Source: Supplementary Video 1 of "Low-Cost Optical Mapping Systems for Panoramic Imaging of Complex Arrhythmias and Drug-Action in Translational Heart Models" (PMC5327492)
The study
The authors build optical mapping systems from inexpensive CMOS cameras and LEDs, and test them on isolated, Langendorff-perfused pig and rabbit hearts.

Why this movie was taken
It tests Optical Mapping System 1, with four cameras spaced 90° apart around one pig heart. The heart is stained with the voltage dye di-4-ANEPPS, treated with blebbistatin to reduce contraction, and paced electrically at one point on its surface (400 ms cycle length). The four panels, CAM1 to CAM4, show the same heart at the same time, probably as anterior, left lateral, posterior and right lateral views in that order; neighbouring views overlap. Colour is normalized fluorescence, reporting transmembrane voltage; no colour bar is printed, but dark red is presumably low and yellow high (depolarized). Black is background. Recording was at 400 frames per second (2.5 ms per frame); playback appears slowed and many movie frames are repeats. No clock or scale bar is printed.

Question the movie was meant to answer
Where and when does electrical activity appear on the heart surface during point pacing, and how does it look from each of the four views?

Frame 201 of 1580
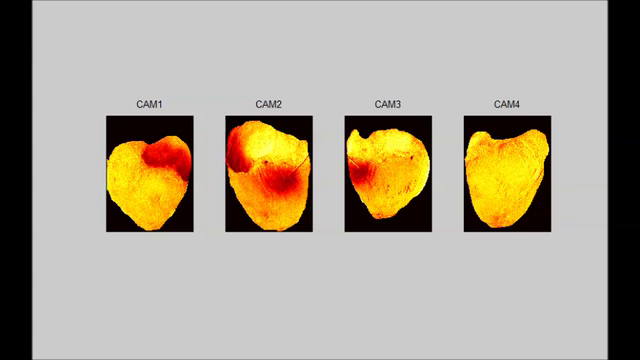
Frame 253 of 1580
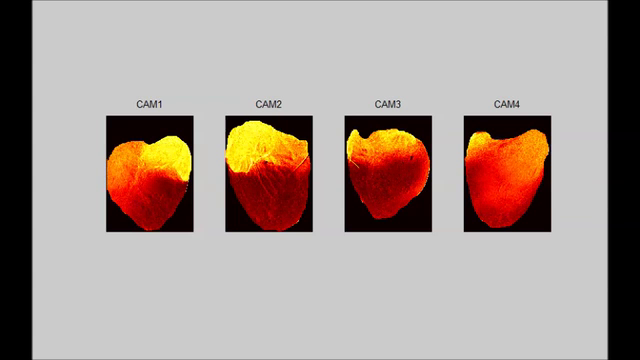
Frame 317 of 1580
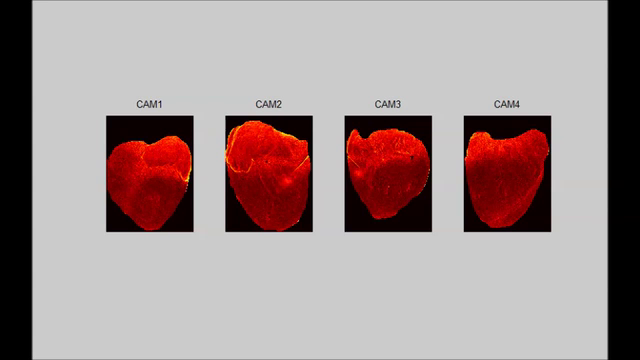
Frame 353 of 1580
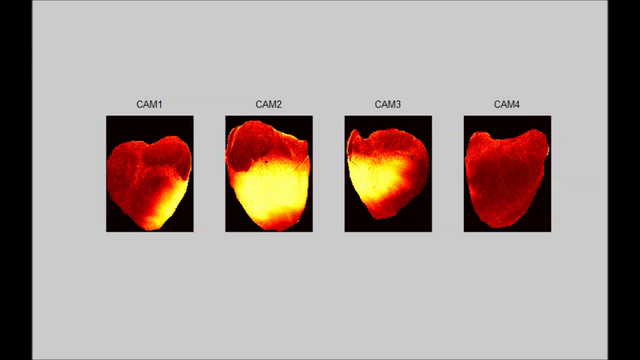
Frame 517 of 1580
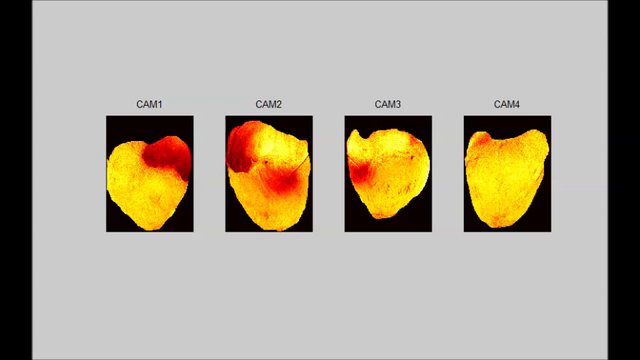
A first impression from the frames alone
Every paced beat is followed by atrial excitation that first appears left and posterior, in two patches, on the same side as the ventricular focus. The frames show posterior left atrium depolarizing before the right atrial area in CAM4 and before the left appendage, in two patches in CAM3 (clearest in frames 181 and 496), in all five cycles. The earlier notes put onset near 205 ms after the stimulus, varying by about 2 ms. Retrograde conduction through the AV node is known to be slow, which fits the delay. Nodal exit normally reaches the septum first, and here the septum is hidden. Inference: the wave leaves the node and surfaces through the coronary sinus musculature or other left-sided inputs. A slowly conducting left-sided accessory connection near the paced wall is a less likely alternative. The two patches could be two epicardial exits of one hidden wave.

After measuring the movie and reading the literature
Paced pig ventricles drive atria from one site
In one isolated pig heart, each of five paced ventricular beats is followed about 200 ms later by an atrial wave that first shows at one place low on the back of the heart, and six of six atrial waves during ventricular fibrillation follow the same order, which fits ordinary backward conduction but was not tested by blocking it.

What is missing comes first. There are no electrograms, no block of the AV node, no second pacing site in this heart and no atrial map in sinus rhythm, so the route by which the ventricles excite the atria is inferred.

What is seen is clear. The ventricles of this pig heart are paced from the left ventricular base, and on five of five beats an atrial wave follows about 200 ms later, repeating within about 1.4 ms. It starts at the back, reaches the CAM4 atrium at about 250 ms and the left appendage at 260-266 ms. That part of the first reading is right.

The 'two patches' are better read as the flanks of one earlier site. On five of five beats the first CAM3 pixels to rise lie on the AV groove between them, at 198-201 ms, and along the groove time increases to both sides. In the authors' outline this is where the left-right ventricular boundary meets the groove, the posterior crux, where a wave from the lower septum or coronary sinus mouth would be expected to surface. The right-hand patch lies over the right ventricle. Some measurements disagree: higher up, a narrow strip between the patches reaches half height late (211-216 ms), CAM2 gives an earliest time 8 ms later than CAM3, and the groove signals are the weakest and mixed with ventricular light.

The best test came from the same heart in ventricular fibrillation, where no wall is paced. Six of six irregular atrial waves follow the same order (rank correlation 0.96-0.98 each) and the median map begins within about two pixels of the paced site. The order therefore does not depend on the paced side. It does not prove that fibrillation waves drive the atria, since a focus near the crux would give the same map; the fixed paced delay and the slow rhythm after pacing stops argue against that.

A second heart only shows the posterior atrium before the left appendage. It answers some paced beats and not others, but which stimulus drives which wave is ambiguous, and its exit site varies between beats, so it does not extend the claim.

Ordinary retrograde conduction through the AV junction remains the best explanation, about 75%. A slow posteroseptal accessory pathway would look alike. 'First' means first on the visible surface.

The paper does not report the wave: its propagation figure stops at 75 ms and its traces are ventricular. The nearest paper opened shows septal exit by the retrograde node in patients. What is left as new is one optical map in one pig heart, matched in fibrillation: a new case of a known kind.

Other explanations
1. Slowly conducting posteroseptal accessory pathway (about 9%). For: an exit at the crux would look identical. Against: rare; nothing here requires it. Not excluded.

2. Left-sided accessory connection near the paced wall, the first reader's alternative (about 3%). For: the pacing site is about 2 cm away. Against: earliest spot is at the LV/RV line on 5 of 5 beats and in VF.

3. Nodal exit by coronary sinus or left azygos muscle with a truly left breakthrough (about 8%). For: the spot lies on the groove, where such muscle would run; the septum is hidden. Against: spread is two-sided from the crux; no pixel to the left leads it.

4. Low-atrial or junctional focus independent of the ventricles (about 5%). For: same map in VF, where coupling to the ventricles is unproven. Against: locking to the stimulus within about 2 ms over 5 beats; slow rhythm after pacing.

5. Display or motion artefact. Rejected for the wave: large upstrokes in four cameras on 5 of 5 beats. Likely for the two-patch look: pixelwise normalization with mixed signal, although the late row-46 times at x=292-298 are not fully explained by it.

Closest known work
PMC10692861 (opened) is the nearest: in a patient paced from the right ventricle, the earliest atrial site by the retrograde AV node was the atrial septum, moving to the left lateral annulus when an accessory pathway dominated; retrograde nodal Wenckebach rates are given. Same: retrograde conduction with a septal exit. Differs: human catheter maps, no epicardial optical map, no VF. Left as new: only the optical surface map in one pig heart and its match in VF.
PMC7192137 (opened by search terms): no matching passage. PMC4550193 (tried): not available.
PMC13198266, PMC12542283, PMC7252768 (search openings only): slow or decremental accessory pathways, eccentric activation, VA conduction in heart block.
No open paper found mapping this in pigs in both pacing and VF (searches), but these match titles and abstracts only. That retrograde conduction can exit near the coronary sinus mouth and that VF can conduct to the atria is established knowledge, recalled and not read here.

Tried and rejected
Two independent breakthroughs: not supported by groove timing or by the between-patch point leading on 5 of 5 beats; row-46 late pixels remain against. Side matched to the pacing site: rejected for this heart by VF. Frame repetition: decoded frames still change step by step. Misregistration to Video 2: at most 1 pixel. Videos 3 and 4 as controls: no usable atria. Exit site in the other heart: failed; beat 1 is earliest in the middle of the groove, beat 2 toward the right, one point did not follow the atrial beats at all (117, 445, 657), and tubing, masking and motion interfere. Wenckebach in that heart: ambiguous.

